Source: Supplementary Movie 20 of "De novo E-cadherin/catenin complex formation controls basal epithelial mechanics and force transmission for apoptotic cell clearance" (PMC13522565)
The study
The authors film living zebrafish embryos at blastula to gastrula stages to ask how cells of the outer surface epithelium take up apoptotic cells, and test the roles of adhesion proteins and the actomyosin cortex.

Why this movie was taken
To follow Myosin II in an epithelial cell around one uptake event. The host is a Tg(actb2:myl12.1-EGFP) embryo, apparently without morpholino; Myosin II (regulatory light chain-GFP) is shown in a purple-to-orange colour scale (magenta in the title card). Only the host carries this marker. Transplanted donor cells, made apoptotic by Bax, carry the membrane marker Lyn-tdTomato (grey/white). After a title card, the large top panel is a face-on view of the basal epithelial surface; the lower strip is a transversal view. Confocal stacks with 1 µm z-spacing, taken every 30-60 s; the printed clock, apparently h:min:s, reaches 00:05:36. Scale bars are probably 10 µm in x and 5 µm in z, as in the matching figure.

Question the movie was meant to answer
How does the Myosin II signal behave, in space and time, where the epithelial cell meets an apoptotic cell?

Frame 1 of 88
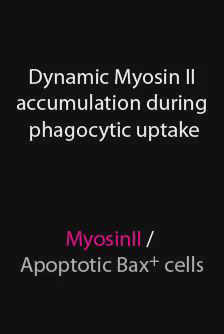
The early zebrafish embryo has few or no professional macrophages to call on, so its outer epithelium clears dying cells itself. Here donor cells driven into apoptosis by Bax, which permeabilises mitochondria and leads to caspase activation, lie beneath the sheet, where an epithelial cell can meet them with its basal surface. In epithelial and professional phagocytes, exposed phosphatidylserine is a common recognition signal, and branched actin pushes the membrane around the target as a cup. Myosin II's role is less settled: it could squeeze the cup's rim, help close it, pull the corpse inward, or stiffen the cortex and resist engulfment.

The experiment probes this by tagging the Myosin II regulatory light chain only in the host, so any Myosin II signal at the contact comes from living host cells and not from the corpse, which Lyn-tdTomato outlines. The promoter is broadly active, so host deep cells touching the same target could also contribute. The reporter shows where motor protein gathers; it does not measure phosphorylation or force. A ring, a patch under the corpse and a whole-cell rise would each suggest a different mechanism.

No cells are visible yet: the frame is a title card, which announces dynamic Myosin II accumulation during uptake. The state of the contact, and whether engulfment has begun, remain unknown.

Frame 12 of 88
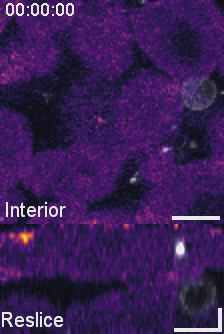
At the start of the clock, an apoptotic target rests against host cells on the basal side of the epithelium, not yet enclosed. Lyn-tdTomato outlines it as a rounded body 7–8 µm across, probably a shrunken cell or large fragment, still bordering a dark gap that is most likely interstitial fluid.

Myosin II is mostly diffuse in the host cytoplasm, which suggests a large unassembled pool. At the target there is at most a faint rise on the side touching the host, barely above the speckle, and no ring or cup. The strongest Myosin II lies at the outer surface in the transversal view: one bright focus, probably an apical cell–cell junction cut across, and smaller foci along the apical cortex. The basal contact therefore begins as a myosin-poor site by comparison.

A compact, bright Lyn-tdTomato particle within the epithelial layer may be debris taken up earlier. Myosin-positive cells beneath the gap are probably host deep cells, so the signal is not exclusively epithelial.

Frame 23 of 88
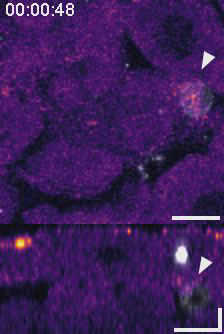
Within 48 s the host cell has begun to concentrate Myosin II where it meets the apoptotic target. In the face-on view, small Myosin II foci now lie across the Lyn-tdTomato body and along its host-facing margin. In the transversal view, a modest focus sits on the target's epithelial side. Because only host cells carry the reporter, this motor pool lies in host cortex covering or bordering the corpse. A slight shift of the optical section toward the top of the target could add to the face-on change.

The distribution is a discontinuous patch, with no closed ring, and the signal elsewhere in the cytoplasm has not clearly risen, which favours local recruitment. Probably RhoA–ROCK signalling assembles filaments from the diffuse pool, although cortical flow could also gather them. The target remains at the basal boundary, so accumulation appears to precede enclosure. Whether it pulls, squeezes or resists is still open.

Cells have also closed much of the interstitial gap, probably through deep-cell movement.

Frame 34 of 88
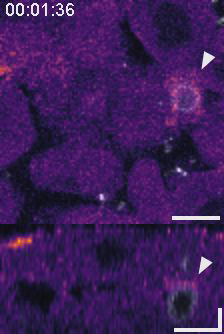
The host cell has reorganised its Myosin II from scattered foci into a cap over the apoptotic target. In the transversal view, a band of Myosin II spans the target's epithelial side at a little over twice the cytoplasmic level, with little enrichment along its flanks or deep side. Face-on, a patchy halo surrounds almost the whole Lyn-tdTomato outline and is weakest beside the interstitial gap. Together these suggest a section through a shallow, cup-like cortical zone, with no evidence of a closed contractile ring at the cup mouth.

Cytoplasmic Myosin II elsewhere has not clearly risen, which strengthens the case for local recruitment. The target has shifted about 2 µm sideways toward the host cell body but shows no inward movement in depth, so assembly still appears to precede internalisation. The cap could tense the cortex against the target or help anchor it; its position alone cannot separate resistance from traction.

Nearby, a deep cell extends a rounded, bleb-like lobe into the reopened interstitial gap, so the earlier closure was transient or plane-dependent.

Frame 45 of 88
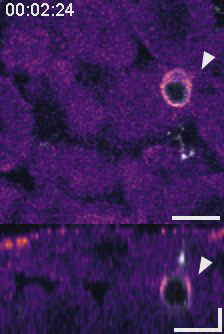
The host cell has moved the Myosin II zone down from the cap to the sides of the apoptotic target, forming a belt. In the transversal view, the motor lines both shoulders and flanks of the Lyn-tdTomato body at almost three times the cytoplasmic level. Over the apical pole, where the cap was strongest, it has weakened, and the deep pole shows no enrichment. Face-on, the patchy halo has become a nearly continuous ring that follows the corpse, with extra Myosin II across one end where the section probably grazes the covering cortex. A plane nearer the target's middle may exaggerate the change from halo to ring. In macrophages eating large particles, actin likewise leaves the cup base as the pseudopods advance [PMC4634337], so the belt probably follows the membrane advancing around the corpse.

The ringed target is oval in this plane, about 5.8 by 7.7 µm, as if squeezed unevenly, though its own shape or crowding by neighbours could also explain this. It sits about 2 µm closer to the apical side, the first hint of inward movement, though neighbouring gaps have shifted too. The bare deep pole may be an open mouth or closed, myosin-poor membrane. Traction, squeezing and resistance all remain possible.

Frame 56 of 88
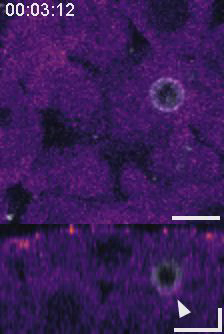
The host cell appears to have taken in the apoptotic target and dismantled most of the Myosin II around it. In the transversal view, the target has moved about 3 µm toward the apical side while the presumed host nucleus and a neighbouring interstitial gap stay at similar depths, so this is better evidence of inward transport than the earlier 2 µm shift. Cytoplasm now surrounds it in both views, consistent with a phagosome, although without a host membrane marker sealing is not proven.

The flanks have fallen from almost three times the cytoplasmic Myosin II level to just above it, leaving mainly the Lyn-tdTomato outline with a few weak foci, while apical foci and cytoplasmic signal persist; this argues for local disassembly over bleaching. The highest Myosin II at the target now lies as a faint patch on its deep side, bare in the previous view, where the mouth would have been. Cap, belt and deep patch thus follow one another from first contact toward the probable closure site. The target is also rounder, as if relieved of uneven squeezing. The loss of the belt accompanies entry: Myosin II could have driven the uptake, or its release could have permitted it.

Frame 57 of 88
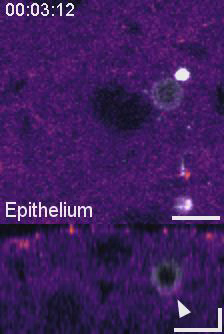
No biological time has passed: the clock still reads 00:03:12 and the transversal view is unchanged, while the face-on section has moved from the basal surface up into the epithelium. The new level strengthens the case for uptake, because the apoptotic target now lies within the epithelial layer, surrounded by host cytoplasm without the branching interstitial gaps seen below. Its Lyn-tdTomato outline is smaller and fainter here, as expected where the section crosses its upper part.

Beside it, a large oval region excludes Myosin II and matches a dark area at the same lateral position in the transversal view; this is probably the host nucleus. The epithelial cell shows no Myosin II ring around the target at this level either, so the earlier loss at the basal section does not simply reflect the coat having moved upward with the cargo. Compact Lyn-tdTomato particles nearby could be remains of earlier meals, although their enclosure is not shown.

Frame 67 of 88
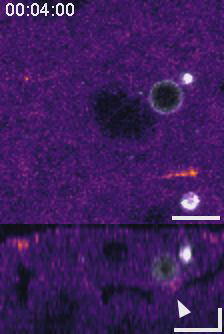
The epithelial cell keeps carrying the apoptotic target inward, leaving a Myosin II patch at the basal side where it entered. In the transversal view, the target rises a little under 2 µm while the apical surface, the presumed nucleus and the interstitial gap below stay at similar depths, so this is probably transport and not whole-tissue drift. The Lyn-tdTomato outline is now round and 7–8 µm across at the epithelial level, as expected if the target has risen until this section cuts nearer its middle. It has probably not swollen.

The outline still has no Myosin II coat. The deep-side patch is more distinct than before, at over twice the cytoplasmic level, and it rises less than 1 µm, so the target is pulling away from it. It lies between two interstitial clefts, which suggests it stays with the basal cortex and does not travel on the cargo. It could mark cortex resealing at the closure site or contracting behind the cargo; position alone cannot decide. The transversal section now cuts the target off-centre, so the brightness gain may be partly a change of plane.

A separate linear Myosin II streak away from the target is perhaps a cell–cell junction and need not relate to uptake.

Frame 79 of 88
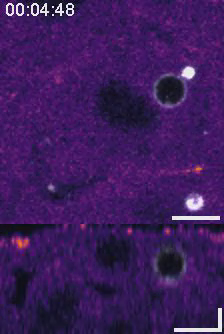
The host cell now holds the apoptotic target as a discrete cargo and has mostly dismantled the basal Myosin II patch left at the entry site. In the transversal view, that patch has shrunk to a faint rim directly under the corpse. Loss after entry fits a brief role in closing the cup or contracting behind the cargo better than a lasting coat, though the section has probably shifted, since the neighbouring debris and part of the gap have left it, and that could exaggerate the decline.

The Lyn-tdTomato outline is round in both views and its interior excludes host Myosin II, as expected for an intact, membrane-bound body in a phagosome. Inward transport has slowed: the target rises by about 1 µm at most, and face-on it shifts together with the presumed nucleus, so the whole cell has probably drifted.

Myosin II foci along the apical cortex look more distinct, probably partly from the new plane, so the basal loss is unlikely to be general dimming.

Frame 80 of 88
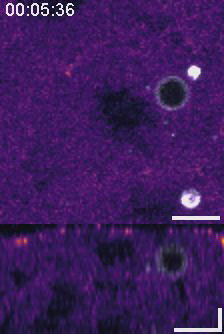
The host cell completes the Myosin II cycle: it has lost the basal remnant beneath the apoptotic target, and essentially only the Lyn-tdTomato outline remains around it in both views. Some apical cortical foci persist, so the loss does not look like general dimming, though the section has shifted again and the Myosin II streak has left the plane.

The target has risen less than 1 µm, about as much as in the previous interval and below one z-step, so inward transport has slowed; whether it has stopped cannot be told at this depth sampling. Its upper edge lies about 4 µm beneath the apical surface, at the level of the presumed nucleus. It keeps its size and its myosin-poor interior, with no sign yet of breakdown.

A narrow dark cleft now lies just below it, probably interstitial space, separated from the target by a thin layer of cytoplasm, as expected if the entry site has closed. Small Lyn-tdTomato specks nearby could be corpse fragments or vesicles; their origin is not visible.

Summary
An epithelial cell at the embryo's surface takes in an apoptotic target through its basal side and briefly assembles Myosin II around it. Only the host carries the reporter, so the contact signal comes from living host cells, most simply the eater, although neighbouring deep cells carry it too. The uptake machinery itself, including receptors, actin and signalling, is not visible here.

At the start, Myosin II was mostly diffuse and the target lay at the basal boundary. By 00:00:48 foci had gathered at the contact. At 00:01:36 they formed a cap on the epithelial side. At 00:02:24 Myosin II formed a belt around the flanks, at almost three times the cytoplasmic level, while the cap had weakened and the target looked oval. By 00:03:12 the target was round, had moved about 3 µm further in and lay within cytoplasm; the flanks had lost most Myosin II and a weak patch lay at the deep pole. At 00:04:00 this patch stood out near the basal surface as the target rose almost 2 µm more. It then faded and was absent at 00:05:36, when the target lay about 4 µm beneath the apical surface. The host probably draws on its diffuse pool and releases it after entry.

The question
Myosin II accumulates locally and transiently where the epithelial cell meets the apoptotic target, and its peak moves along the target: foci (frame 23), an apical-side cap (frame 34), a belt on the flanks (frame 45), then the deep pole (frames 56 and 67), gone by frame 80. Persistent apical foci argue against general bleaching. Another control movie from the study shows an apparently similar event, with a Myosin II patch, then a halo around a dark body, lost within about three minutes.

The movie answers the descriptive question fairly clearly for one event, but only partly overall. The face-on section changes level between frames 56 and 57, sampling is coarse, and no host membrane marker shows sealing. It cannot say whether Myosin II drives, restrains or merely accompanies uptake. Elsewhere, Myosin II contributes to cup closure in macrophages [PMC8585483] and retinal pigment epithelium [PMC9485704], which makes a closing role plausible here.

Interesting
1. The target rose almost 2 µm after its flanks lost Myosin II, while the basal patch stayed near the entry site. Contraction behind the cargo may push it, or microtubule motors may carry it. Confidence is moderate for the movement and low for the cause. Test: image microtubules with a host membrane marker, and inhibit dynein or locally inactivate Myosin II after entry.

2. Cap, belt and deep patch could be one Myosin II zone sweeping from first contact to closure, or separate pools assembled in turn. In macrophages, actin leaves the cup base as pseudopods advance and last marks the scission site [PMC4634337], which favours a sweep. Confidence is moderate, because 48 s steps and a changing section could contribute. Test: fast volumetric imaging with a RhoA activity sensor and a membrane marker, plus photobleaching of each zone.

3. The target was oval when the belt was strongest and round once it had gone. Myosin II may squeeze it, or the section and neighbours may account for the shape. Confidence is low. Test: follow outlines in three dimensions for many targets, with and without Myosin II inhibition.

